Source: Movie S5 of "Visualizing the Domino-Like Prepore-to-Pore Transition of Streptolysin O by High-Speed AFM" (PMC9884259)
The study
The author uses high-speed AFM to film streptolysin O (SLO), a pore-forming toxin of Streptococcus pyogenes, on supported lipid membranes (DOPC and cholesterol, 4:6). SLO forms ring- or arc-shaped oligomers. Earlier electron microscopy found two states: a prepore about 11 nm high and a membrane-inserted pore about 6 nm high.

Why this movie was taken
It is part of tests of how subunits in one oligomer affect each other. Purified wild-type SLO was mixed 4:6 with a mutant carrying an engineered disulfide bond between domains 2 and 3, which prevents a subunit inserting by itself. No reducing agent (DTT) was present, and no extra force was applied with the tip. SLO (0.8 µM) was added to the membrane and unattached protein was washed away after about 3 min. There are no cells or fluorescent labels; the image shows surface height, with brighter meaning higher. Single panel, 120 × 120 nm, one frame every 0.2 s, clock printed in the frame (0 to 2.6 s). Scale bar 30 nm.

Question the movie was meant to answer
Do oligomers of mixed wild-type and mutant subunits change in height or shape over time, and if so, how?

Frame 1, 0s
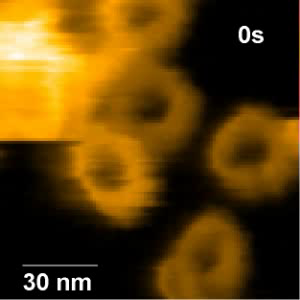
Streptolysin O is at work here on a cholesterol-rich bilayer, its normal target. From other work, soluble monomers bind cholesterol through domain 4 and assemble side by side into arcs and rings. These first stand tall as a prepore; then domain 2 collapses, and domain 3 is freed to unfold helices into β-hairpins that line a membrane pore, lowering the oligomer from about 11 to 6 nm. The engineered disulfide ties domain 3 to domain 2, so a locked subunit should not insert alone. Mixing it with wild type asks whether neighbours can carry locked subunits down, or whether locked subunits hold wild-type ones up.

The toxin has already oligomerised, and two height classes are present. The central ring, the isolated ring and the arc-like oligomer lowest in the field share one low level. The smaller ring touching the central one stands about 1.5 times as bright all round, so it is probably a prepore beside lowered, pore-like assemblies; without a height scale this stays tentative. The larger rings measure roughly 23–25 nm from crest to crest and about 40 nm across their outer edges, which the tip broadens. An even taller mass adjoins the cluster, perhaps stacked protein. It ends abruptly along one scan line, so it may have moved or detached during the scan, though a tip artefact is possible. Subunit composition is invisible here, and a low centre alone does not prove an open pore.

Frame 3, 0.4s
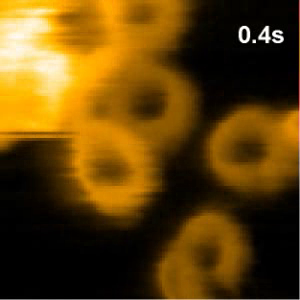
The oligomers hold their states over this 0.4 s: no ring visibly drops, rises or breaks apart, and their height differences persist, with the smaller ring tall all round and the central ring touching it low. The rings also keep their places to within a few nanometres, as expected for large assemblies anchored to cholesterol by many domain 4 contacts and perhaps by inserted β-hairpins. Stability alone cannot tell a finished pore from a prepore held up by locked subunits.

The lowest oligomer in the field now looks less like a closed ring than a hooked arc, with a gap beside a second arm. The gap was shallow at 0 and 0.2 s, so either an arc end is flexing away from the second arm or the tip resolved it better in this one scan.

The tall mass was not lost mid-scan: it is still there, and its sharp edge recurs within about 3 nm in each pass. That rules out a single detachment or collapse and suggests something repeated at every scan, such as loosely held protein pushed aside by the tip or a tracking artefact. Its shifting top fits loosely held protein.

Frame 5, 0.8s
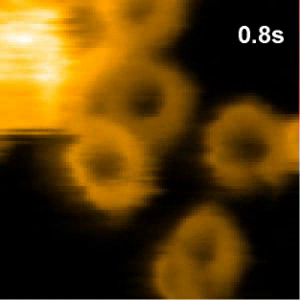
One flank of the tall toxin ring is starting to give way. Between 0.4 and 0.6 s the side of the smaller ring facing the isolated ring becomes ragged and its crest sinks to roughly half way toward the low rings' level, and it is still reduced at 0.8 s although the outline is rounder. The rest of the rim stays tall, including the stretch against the central ring. This may mark a weak point where a few subunits have lowered or switch back and forth, but unsteady tip tracking on a flexible wall would also dim it, so I would not yet call it a prepore-to-pore step. The ring shifts by no more than about 2 nm, close to the general drift. No other ring changes height, and the central ring stays low.

The isolated ring touches a taller neighbour at the field's edge. Their junction narrows from about 26 to 21 nm at 0.8 s and the neighbour's tall wall reaches farther along it, as it also did at 0.2 s. The two assemblies probably move loosely against each other, although tip dragging could contribute; I would not call it subunit loss or separation.

The gap in the lowest oligomer is now much less distinct, so its reading as a hooked arc is less secure; two small arcs pressed together would also fit.

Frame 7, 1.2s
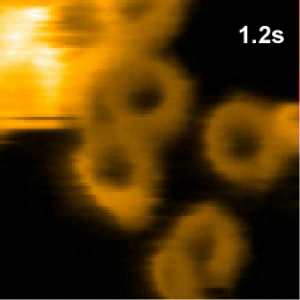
Part of one toxin oligomer has now collapsed toward the membrane, the first clear height switch in this movie. At 0.8 s the smaller ring of the touching pair was still tall except for one half-lowered flank. By 1.0 s that flank and the stretch against the central ring have dropped to about that ring's level, and they stay low at 1.2 s. The rim farthest from the central ring remains tall. The main drop took no more than about one scan, while the shape kept changing: the tall part draws out by about 4–5 nm into a blunt point.

This fits a partial prepore-to-pore transition, with domain 2 folding down in some subunits while their neighbours stay upright. The lowered stretch spans rather more than half the ring, a larger share than the 40% wild type in the mix, so it probably includes locked subunits if this ring has the bulk composition. The tall remainder may be rich in them, but composition is invisible. Because the already reduced flank faces away from the central ring, contact with that low ring need not have triggered the drop, and tip contact could contribute.

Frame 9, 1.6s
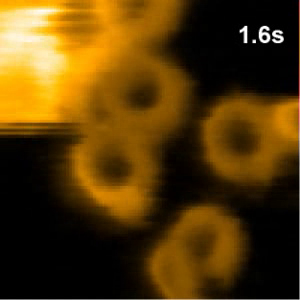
The partly collapsed oligomer has paused in a mixed state: the subunits that dropped stay low through 1.6 s, while the rim farthest from the central ring stays tall. The drop itself took no more than about one scan, so a persistence of roughly 0.6 s suggests the fall does not automatically run all round the ring. The border between low and tall subunits also hardly moves, so there is no sign of a slow creep along the rim. Disulfide-locked subunits in the tall stretch could be what stops it, but wild-type subunits waiting to insert would look the same. The tall part's blunt point keeps its length and height once general drift is allowed for, so the distorted shape is held, not just a momentary flex. No other ring switches height.

The isolated ring and its taller neighbour stay in contact across a junction of about 20 nm at 1.4 s and 22 nm at 1.6 s. These small changes suggest loose motion of the neighbour or tip dragging, not separation.

The lowest oligomer's gap is again distinct at 1.6 s, modestly favouring an open arc with a second arm beside it.

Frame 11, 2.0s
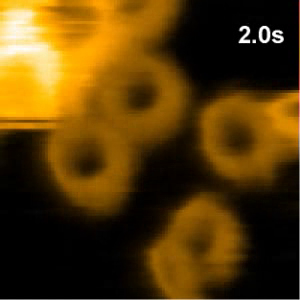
The toxin ring that was partly collapsed has now completed its drop. Its tall rim persists through 1.8 s, then by 2.0 s sinks to nearly the level of the first stretch and of the adjacent central ring, leaving a closed, egg-shaped ring of almost uniform height. The prepore-to-pore change thus probably came in two fast main steps, each within about one scan, separated by a pause of roughly 0.8 s: the tall stretch was delayed, not permanently blocked.

With 60% mutant and no DTT, random mixing would make a long all-wild-type stretch unlikely, so lowered neighbours may have pulled locked subunits down. This outcome is not automatic: in the related toxin suilysin, an equal share of locked mutant kept most oligomers in the prepore state [PMC4381977]. Nor does height loss prove that hairpins inserted. In perfringolysin O, locked prepores pressed by an AFM tip collapsed to pore height without any reducing agent [PMC4714976].

During this second step the ring also shifts about 11 nm while the central ring barely moves. The shift runs along the tip's fast scan direction, so a tip push is a real possibility, as is sliding of a weakly anchored ring. No other ring clearly switches height.

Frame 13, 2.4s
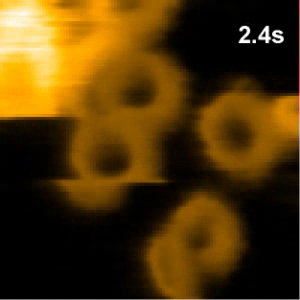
The fully lowered toxin ring stays low but is still mobile. From 2.0 to 2.4 s its rim keeps nearly the central ring's height all round, with no subunits rising again, so both collapse steps have held over this short window.

By 2.4 s the ring appears cut in two. Most of it lies about 10 nm from its 2.2 s position, back where the ring sat at 1.8 s before the second drop, while its farthest edge is where it was at 2.2 s. The closed oligomer probably hopped between two positions while the tip was scanning it, rather than breaking. The isolated ring, crossed by many of the same scan lines, shows no such offset, which argues against a jump of the whole image.

The second drop therefore did not fix the ring in place. In suilysin, prepores are more mobile than pores [PMC4381977], so shallow or incomplete insertion would fit, but a pore can also slide within a fluid bilayer. The hop again runs along the fast scan direction, so a tip push is equally possible.

The lowest oligomer's gap is distinct at 2.2 s and narrower at 2.4 s, which suggests a flexible open arc against a second arm.

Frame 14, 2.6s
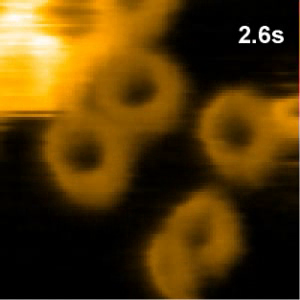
The collapsed toxin oligomer survives its jump as one intact, closed ring. At 2.6 s its wall is continuous and evenly low, level with the still-touching central ring. It sits about 10 nm back from most of its 2.4 s image, in line with the lower edge recorded then. This supports a whole-ring jump mid-scan rather than breakage, and makes the displacement reversible. Lateral bonds between subunits evidently hold while the assembly slides, whether by diffusion in the bilayer or under tip pushes.

No part of the ring has risen again in the 0.6 s since the second drop, as expected if collapse is effectively one-way, though the window is short. No other oligomer switches height, and the lowest still looks like an arc against a second arm.

Overall, one ring lowered in two steps with a pause. This is consistent with neighbours carrying disulfide-locked subunits down, but its composition and membrane insertion remain unseen, and one ring cannot establish the mechanism.

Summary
Streptolysin O oligomers are seen here partway through conversion from prepore to pore. From other work, monomers bind cholesterol through domain 4 and assemble into tall prepores. Domain 2 then collapses, lowering domain 3 so that its hairpins can enter the bilayer.

The rings and arcs have already assembled at 0 s. The central ring is low throughout, as are most others, and the smaller ring touching it starts tall. At 0.6–0.8 s the flank of the smaller ring facing the isolated ring looks ragged and partly lowered. Between 0.8 and 1.0 s that flank and the wall nearest the central ring drop fully within about one scan. The far rim stays tall until 1.8 s and drops by 2.0 s, leaving a closed, evenly low, egg-shaped ring.

During the second drop the ring shifts about 11 nm. It hops back to its earlier place during the 2.4 s scan and out again, but is intact at 2.6 s, so bonds between subunits hold while it moves. No part rises again and no other oligomer clearly switches height. The lowest assembly in the field still looks like an arc against a second arm, and the tall mass keeps its height.

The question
The movie answers this partly. One oligomer clearly changes height and shape: it is tall all round at 0 s, reduced on one flank at 0.8 s, more than half low with a drawn-out tall rim at 1.6 s, and uniformly low and closed at 2.0 and 2.6 s. Subunits in one ring can therefore drop at different times, in two fast main steps separated by a pause of about 0.8 s.

If the ring is mixed, as the 4:6 ratio makes likely, lowered neighbours probably brought disulfide-locked subunits down. Suilysin mixed equally with a locked mutant mostly stayed prepore [PMC4381977], so such rescue is not a given. The frames show neither which subunits are mutant nor whether hairpins inserted; locked perfringolysin O can be pressed to pore height without reducing agent [PMC4714976]. One event without all-mutant and all-wild-type controls cannot establish cooperation or exclude tip effects.

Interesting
First, collapse seems to be preceded by a weak flank. The side that dims at 0.6 s lies within the stretch that drops at 1.0 s, which also includes the contact with the low central ring. A few early subunits might start the fall, or contact might promote it. Confidence is low, with one event and possible tip effects. Compare where collapse starts in many touching and isolated rings, with faster line scans.

Second, the collapsed ring still hops about 10 nm between two positions, while the central ring, at similar height, barely moves. Equal height may hide different insertion depth, perhaps because locked hairpins stay out of the bilayer; suilysin prepores are more mobile than pores [PMC4381977]. I am confident of the movement but not of its cause, since it runs along the fast scan direction and the tip could push the ring. Vary scan direction and force, add DTT, and compare mobility with wild-type pores.

Third, the ring's centre looks deeper after each drop (0.8, 1.0 and 2.0 s). Lipid could have cleared from the lumen, but a lower wall also lets the tip reach deeper, so confidence is low. Height profiles with tip-shape modelling, or conductance recordings of the same mixture, would help.

